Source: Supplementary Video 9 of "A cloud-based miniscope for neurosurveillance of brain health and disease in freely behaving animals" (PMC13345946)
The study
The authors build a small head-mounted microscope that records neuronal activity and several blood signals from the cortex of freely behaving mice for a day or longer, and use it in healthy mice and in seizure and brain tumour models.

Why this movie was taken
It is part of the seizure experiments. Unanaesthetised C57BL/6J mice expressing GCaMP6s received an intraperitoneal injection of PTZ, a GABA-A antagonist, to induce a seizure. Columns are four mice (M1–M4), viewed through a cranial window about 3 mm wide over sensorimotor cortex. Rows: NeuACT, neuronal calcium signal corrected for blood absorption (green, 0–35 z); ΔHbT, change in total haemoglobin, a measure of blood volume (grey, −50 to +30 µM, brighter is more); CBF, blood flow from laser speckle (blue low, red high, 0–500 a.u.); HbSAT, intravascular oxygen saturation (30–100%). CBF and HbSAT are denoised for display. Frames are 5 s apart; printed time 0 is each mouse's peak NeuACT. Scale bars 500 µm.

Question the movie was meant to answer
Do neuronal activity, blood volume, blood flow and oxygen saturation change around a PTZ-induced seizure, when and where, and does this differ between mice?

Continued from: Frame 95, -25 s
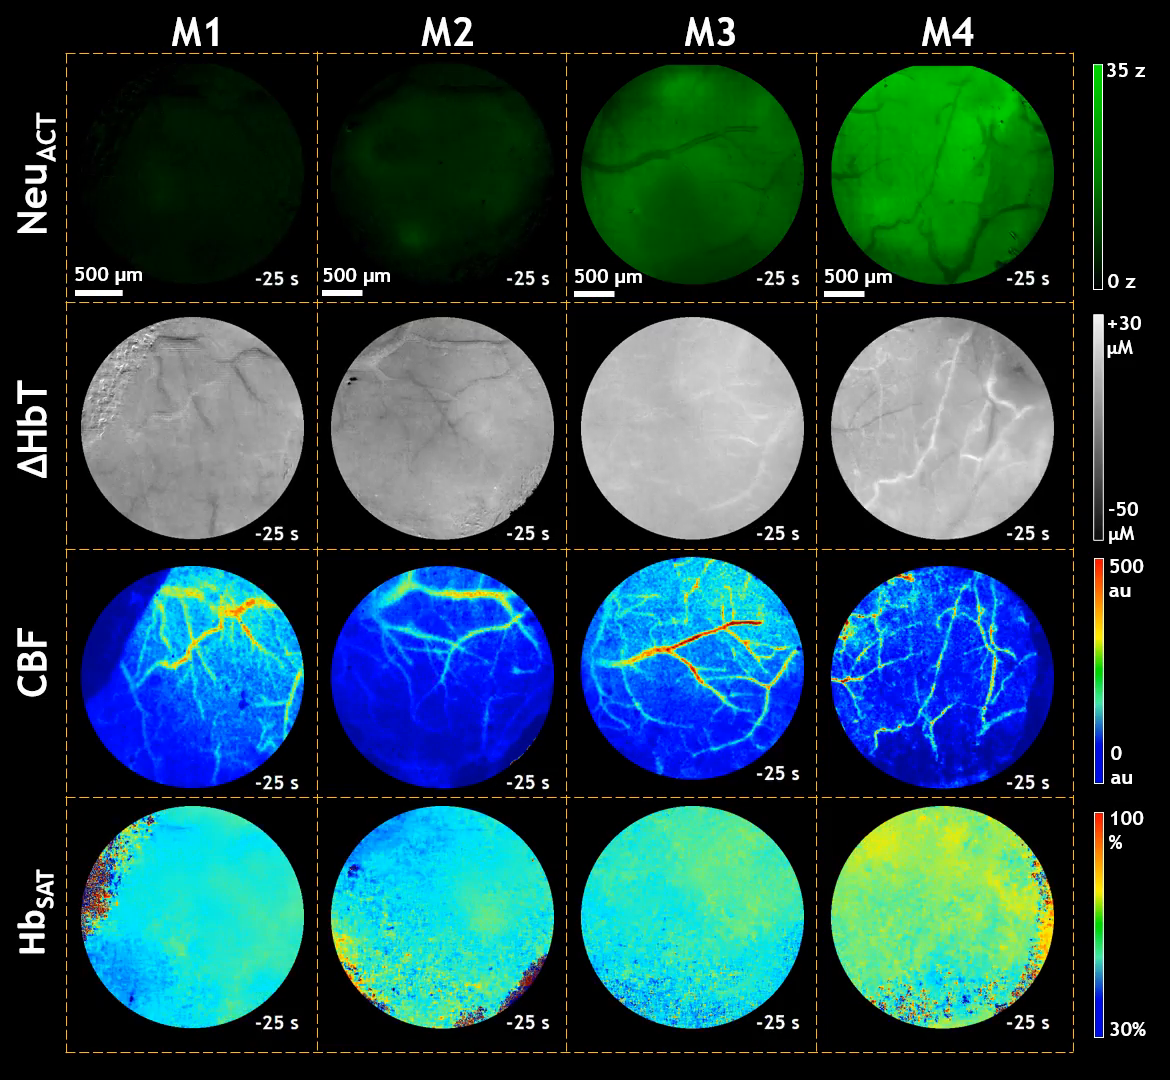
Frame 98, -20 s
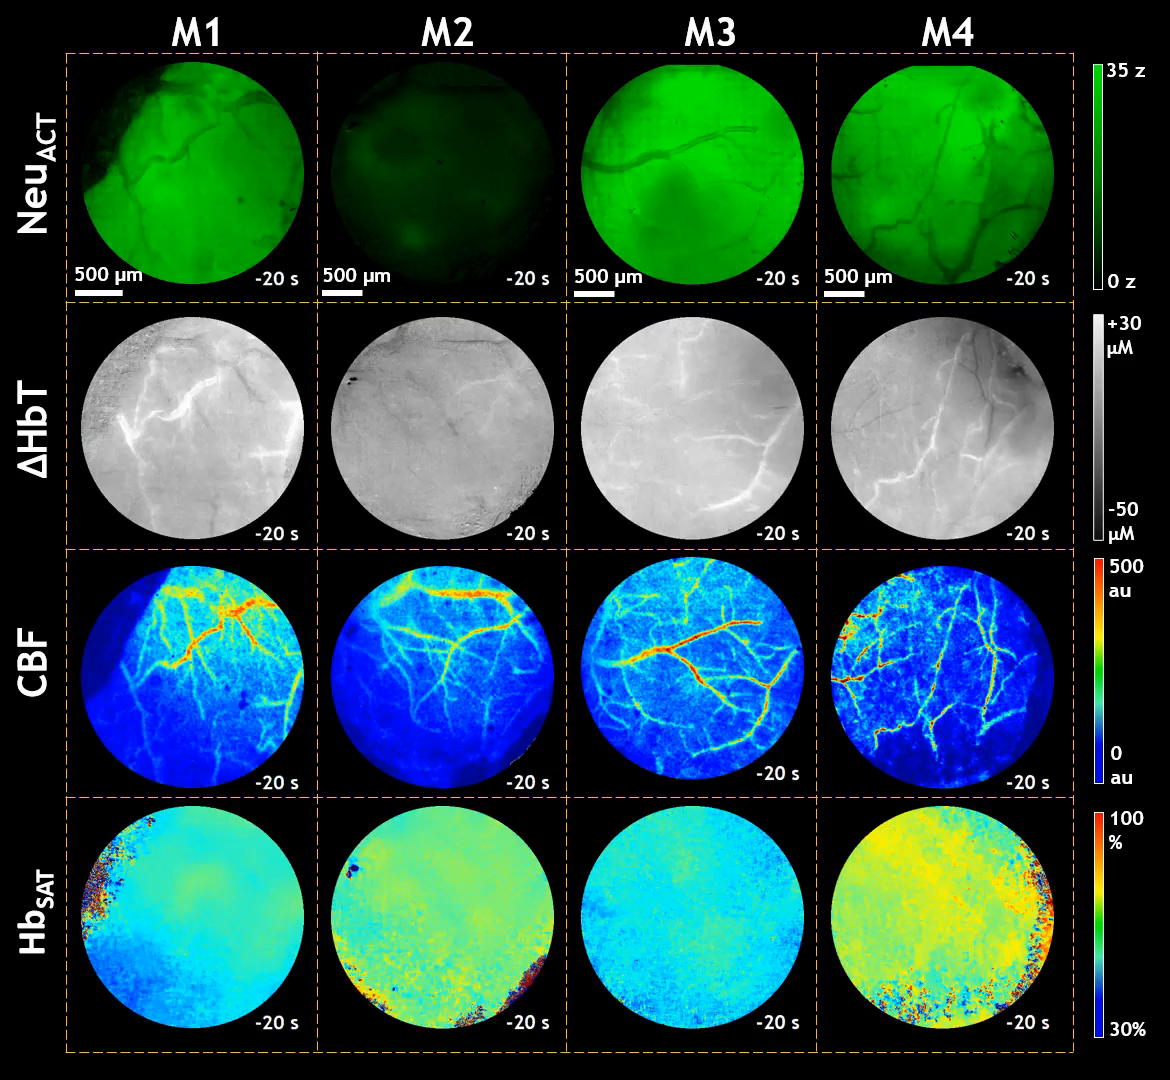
M1's cortex ignites last of the three but just as abruptly: its neurons go from near silence to strong discharge across the window in one 5 s step, with no visible focus at this sampling. Its pial vessels fill strongly, probably by arteriolar dilation, but CBF rises only slightly. HbSAT edges up centrally and falls toward one poorly perfused margin, so supply keeps pace unevenly.

M3's coupling starts to fail. NeuACT climbs to about 30 z and its artery fills and flows faster, yet HbSAT slips by a few percent across most of the window. Consumption has probably overtaken delivery. One margin has also begun to lose blood volume while the rest still gains, the same kind of local loss M4 showed 5 s earlier.

M4's neurons keep firing at their plateau while HbSAT climbs to about 70%, so supply still exceeds demand. Blood volume falls further at the earlier depleted margin, which now reaches inward, but the blood there stays oxygenated, so less volume does not yet mean hypoxia.

M2 gains flow and oxygen with no added NeuACT, again suggesting a vascular or systemic swing.

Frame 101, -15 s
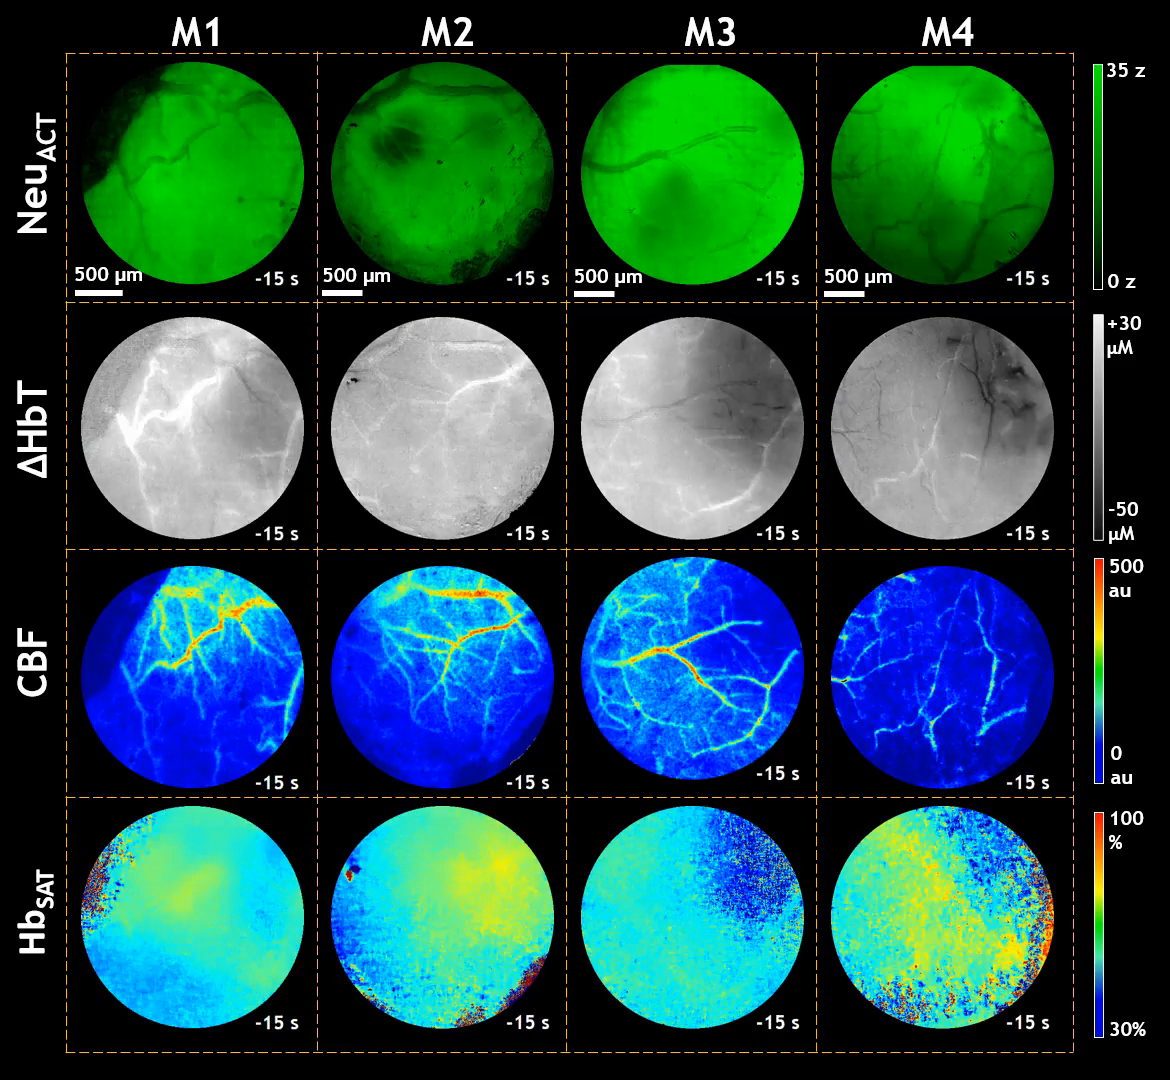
M3's cortex now loses blood supply in one sector while its neurons keep discharging. Within 5 s, haemoglobin drops from the tissue there, local CBF halves and HbSAT sinks to about 45%, though low haemoglobin makes that value noisy. The main vessel, a vein by its late filling in the study's dye-transit movie, empties where it drains that sector, so less blood is reaching it. NeuACT stays high, so reduced delivery now adds to heavy consumption. Arteriolar constriction is the likely cause; seizures can trigger spreading depolarization, which can constrict vessels, but I see no distinct calcium wave here.

M4's depleted margin enlarges by roughly half a millimetre and now desaturates, so the oxygen reserve I noted there has run out. Flow falls across its window as activity contracts toward a bright patch beside that margin. M1 starts the same way: one side loses volume and some oxygen while its main pial vessels swell further. In all three mice the loss begins on the same side of the window.

M2's neurons finally ignite across nearly the whole window, sparing one patch. Its pial tree fills and flow holds, but HbSAT climbs only around that tree and falls toward the opposite margin.

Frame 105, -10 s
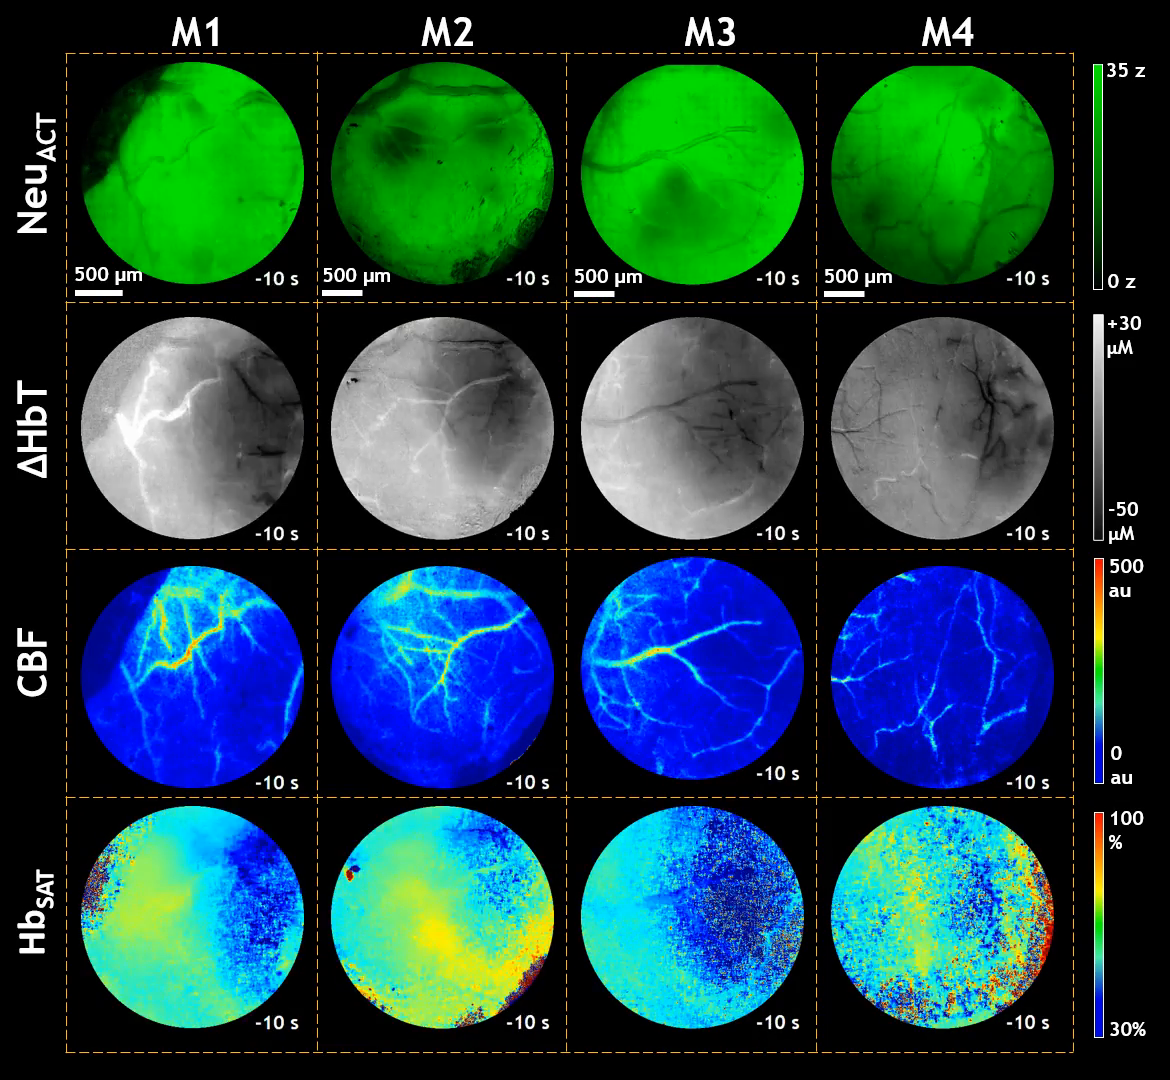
All four cortices now lose blood supply in a sector while their neurons keep firing, and in each the loss enters from the same side of the window. M3's depleted territory advances about half a millimetre in 5 s, close to 6 mm/min, and HbSAT in the low 40s spreads with it. Its feeding artery, still dilated at -20 s, now empties and loses half its flow, so constriction reaches the supplying vessels. Such an advance fits spreading depolarization, which runs at 3-9 mm/min and accompanies PTZ seizures in rats [PMC13607438], or a travelling constriction; near-ceiling NeuACT could hide a calcium wave.

M1 confirms my suspicion: one side empties and desaturates to about 45%, while its pial tree opposite stays engorged and that cortex gains oxygen. NeuACT still rises window-wide, so neurons on the starved side outrun their supply. M2 joins: a sector that had just filled loses volume, flow and oxygen, yet neurons at its margin brighten and neighbouring HbSAT rises.

M4's activity widens again, contradicting steady contraction. Blood volume falls across its whole window, the desaturated zone moves inward, and the margin first affected partly reoxygenates, as behind a passing wave.

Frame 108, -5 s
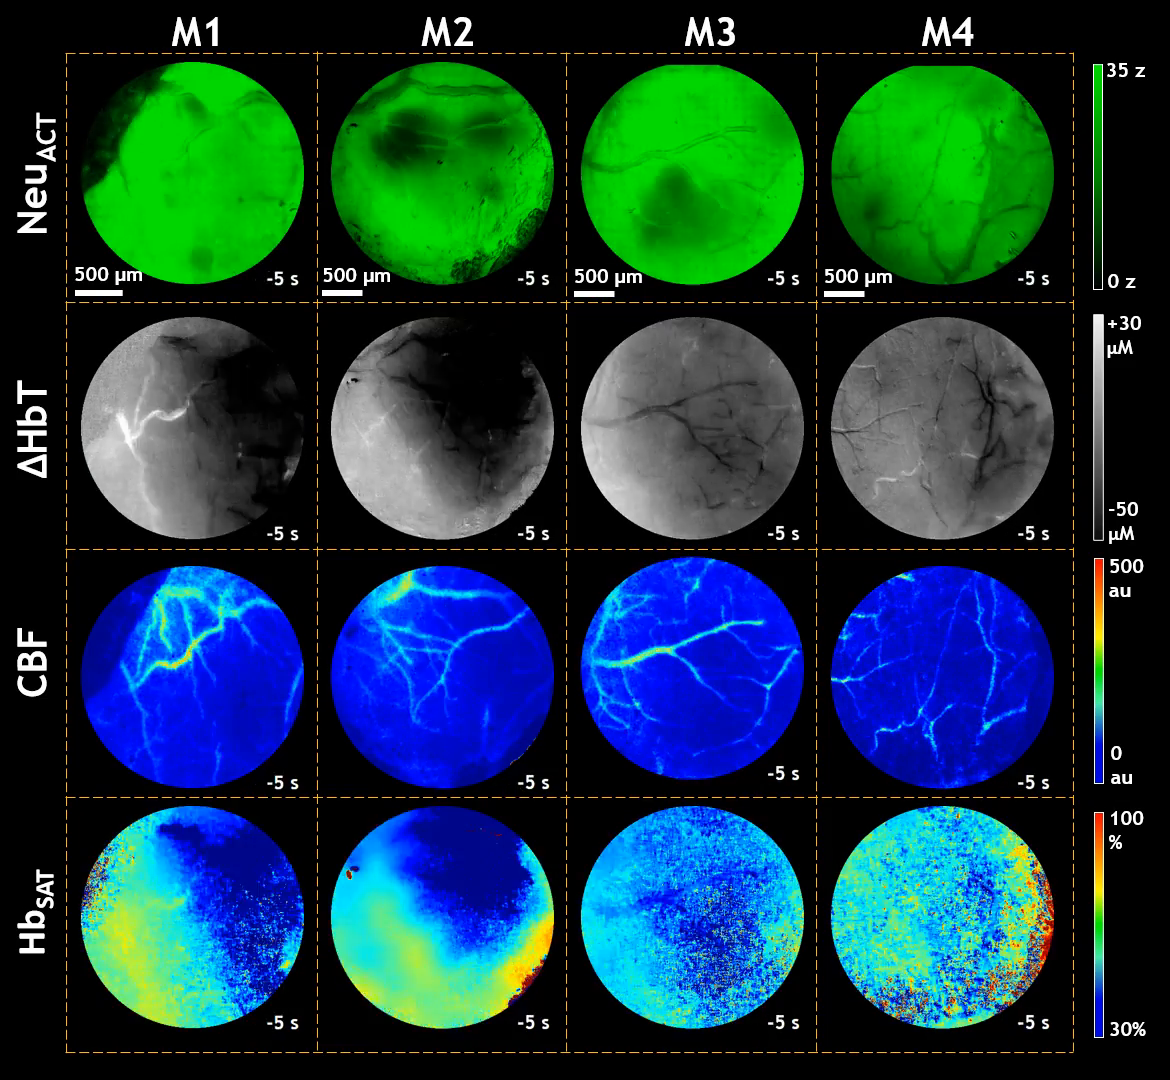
M1 and M2 move from partial to severe loss of cortical blood supply just as their seizures approach peak, with depletion advancing in the same direction across both windows. In M2, the depleted sector advances about 0.6 mm in 5 s, in M1 about 0.4 mm. M2's pial tree, filled until now, empties and slows, so arteriolar constriction probably reaches the supplying vessels. M1's branch beside its starved sector also empties, while the root stays engorged and flow falls only modestly. In both, volume loss reaches the display floor and HbSAT falls to about 30-35%; extreme haemoglobin loss makes the exact saturation uncertain.

M1's neurons hold near the display ceiling even on the starved side, so oxygen demand persists under failing delivery. M2's neurons intensify, except in poorly active patches that darken beside and within the depleted sector. Energy failure could silence them, but they were already weak.

M3's worst territory partly refills and reoxygenates while volume and HbSAT fall on its other side, fitting a passing constrictive wave. M4's activity strengthens slightly, mainly on the side farthest from its first depleted margin, as oxygen declines to the mid-50s across the window, so supply now trails demand there too.

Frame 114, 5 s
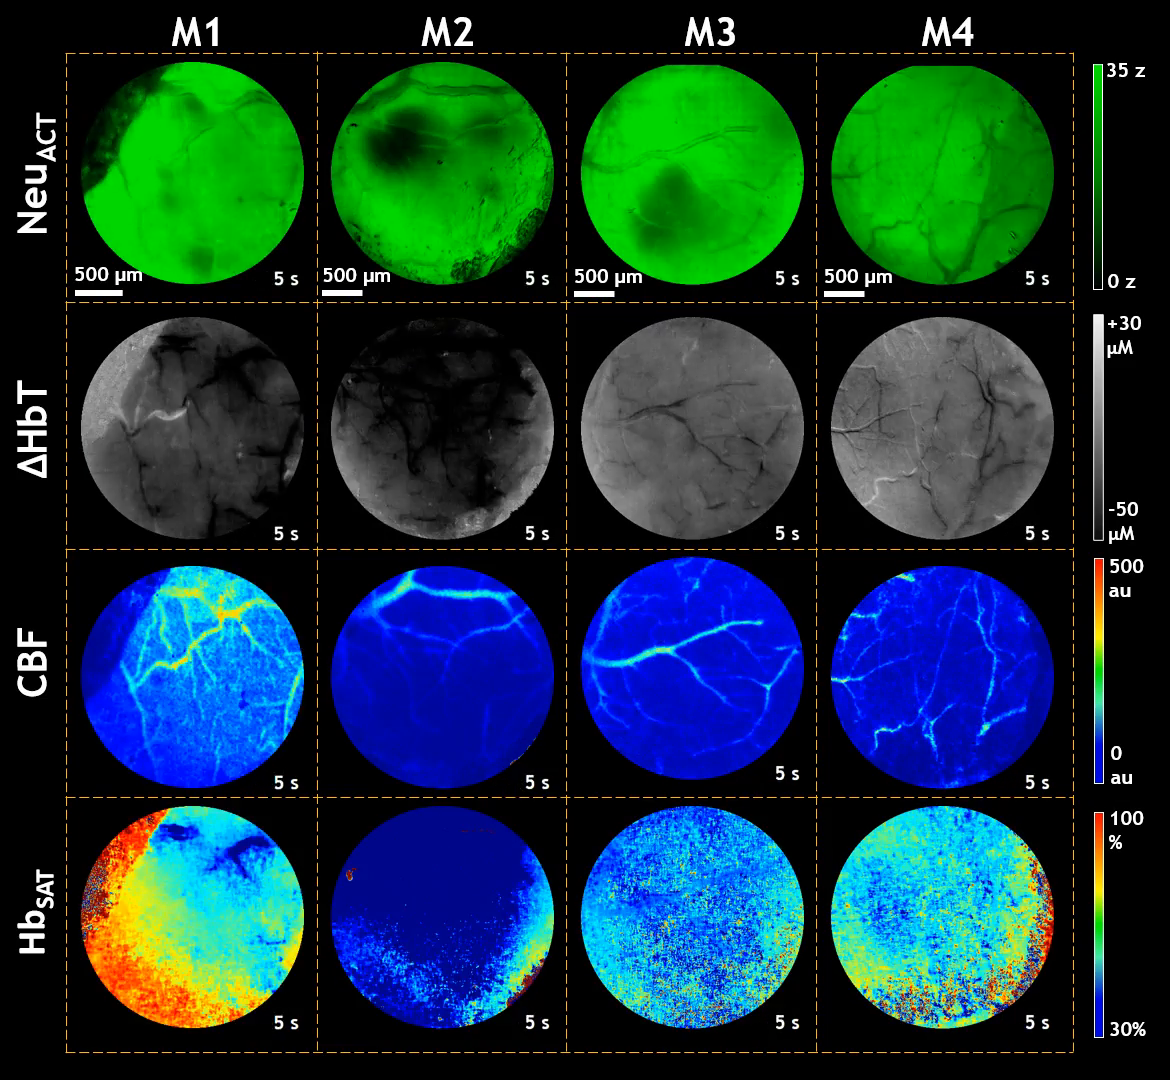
The four cortices pass their NeuACT peak at 0 s, with neurons near the display ceiling in M1 and M3 and around 25-28 z in M2 and M4, but their blood supplies diverge. M2's failure becomes nearly global: by 0 s the depletion has crossed much of the window, and by 5 s haemoglobin is low almost everywhere, HbSAT sits near 30%, and the pial branches barely flow, while a large vessel at the margin keeps flowing. The weaker of M2's two dark neuronal patches falls to about a third of its earlier level and stays there, which keeps energy failure possible.

In M1, depletion reaches the far side by 5 s and the pial root empties, yet HbSAT rises there and then across most of the window as CBF jumps. The diffuse CBF rise could include movement, and the highest oxygen values appear where haemoglobin is being lost, so both are doubtful.

M3's blood volume evens out as its smaller branches slow, leaving broad, moderate hypoxia near 46-49%. M4's weak margin, the last reached by depletion, now peaks while the side depleted first is already fading, so peak calcium has crossed its window in the same direction as the blood loss. Its oxygen stays patchy in the mid-50s.

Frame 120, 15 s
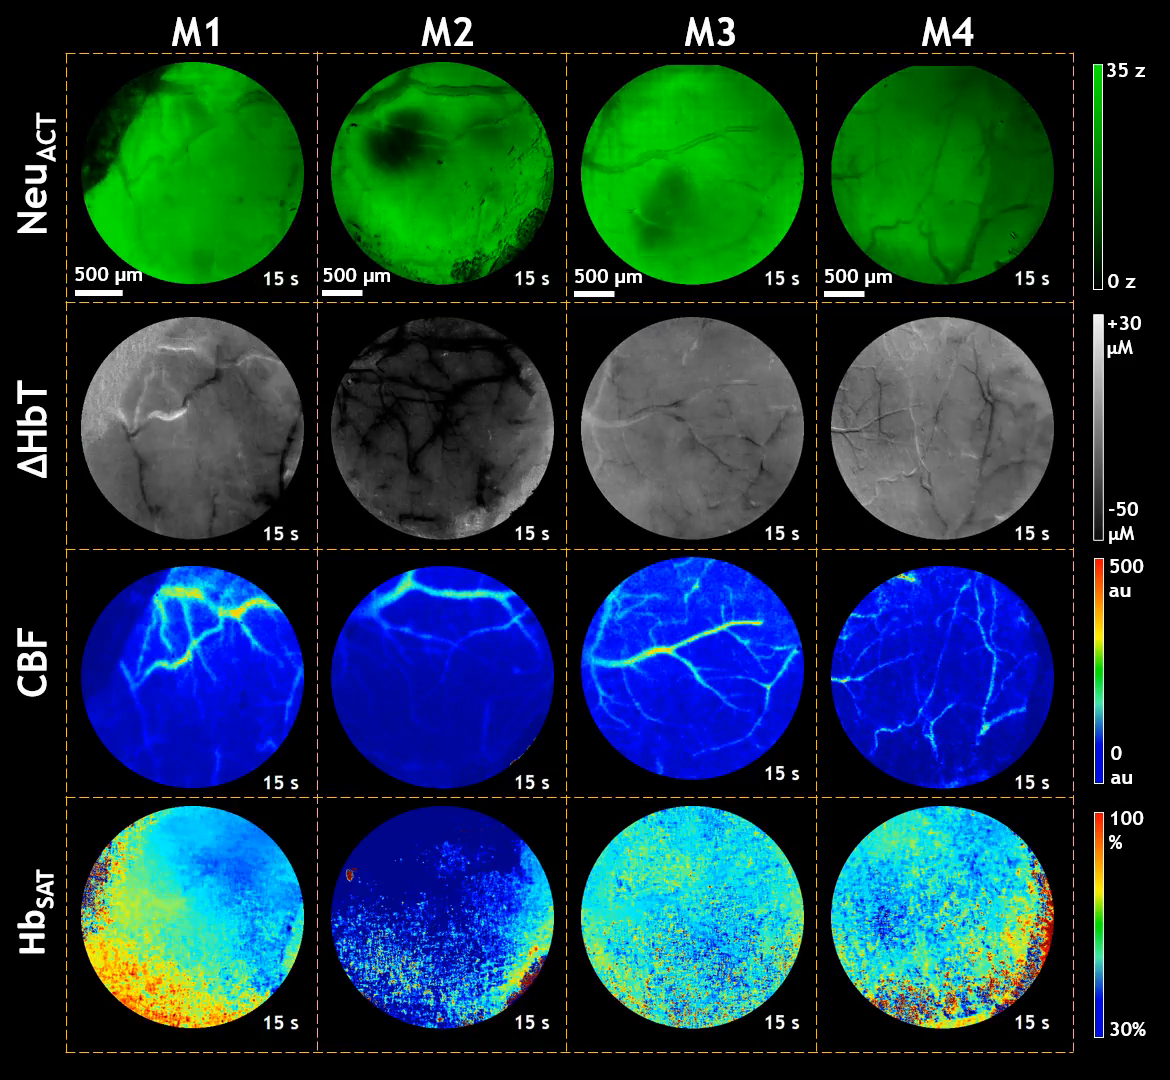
The four cortices begin to leave peak discharge, but their blood supplies recover at different rates. NeuACT eases in all four and falls most in M4. In M1, M3 and M4 it falls furthest on the side that lost blood first, so failing supply, or whatever event carried the depletion across, may help end firing there. Potassium currents and adenosine are other known brakes; this movie cannot tell which acts.

M3's supply recovers first: its draining vein refills, flow rises in branches and tissue, and HbSAT climbs to roughly 55%, probably through arteriolar relaxation combined with lower demand. M1's vessels and tissue regain haemoglobin and its pial root refills. Its diffuse CBF surge vanishes within 5 s while pial branches keep flowing, so the surge was probably movement. HbSAT falls back from its extremes as blood returns, supporting my doubts about those values.

M2 remains severely underperfused although its neurons stay active. Its tissue regains a little blood and oxygen, but its pial vessels remain depleted. M4's oxygen barely changes despite its quieter neurons.

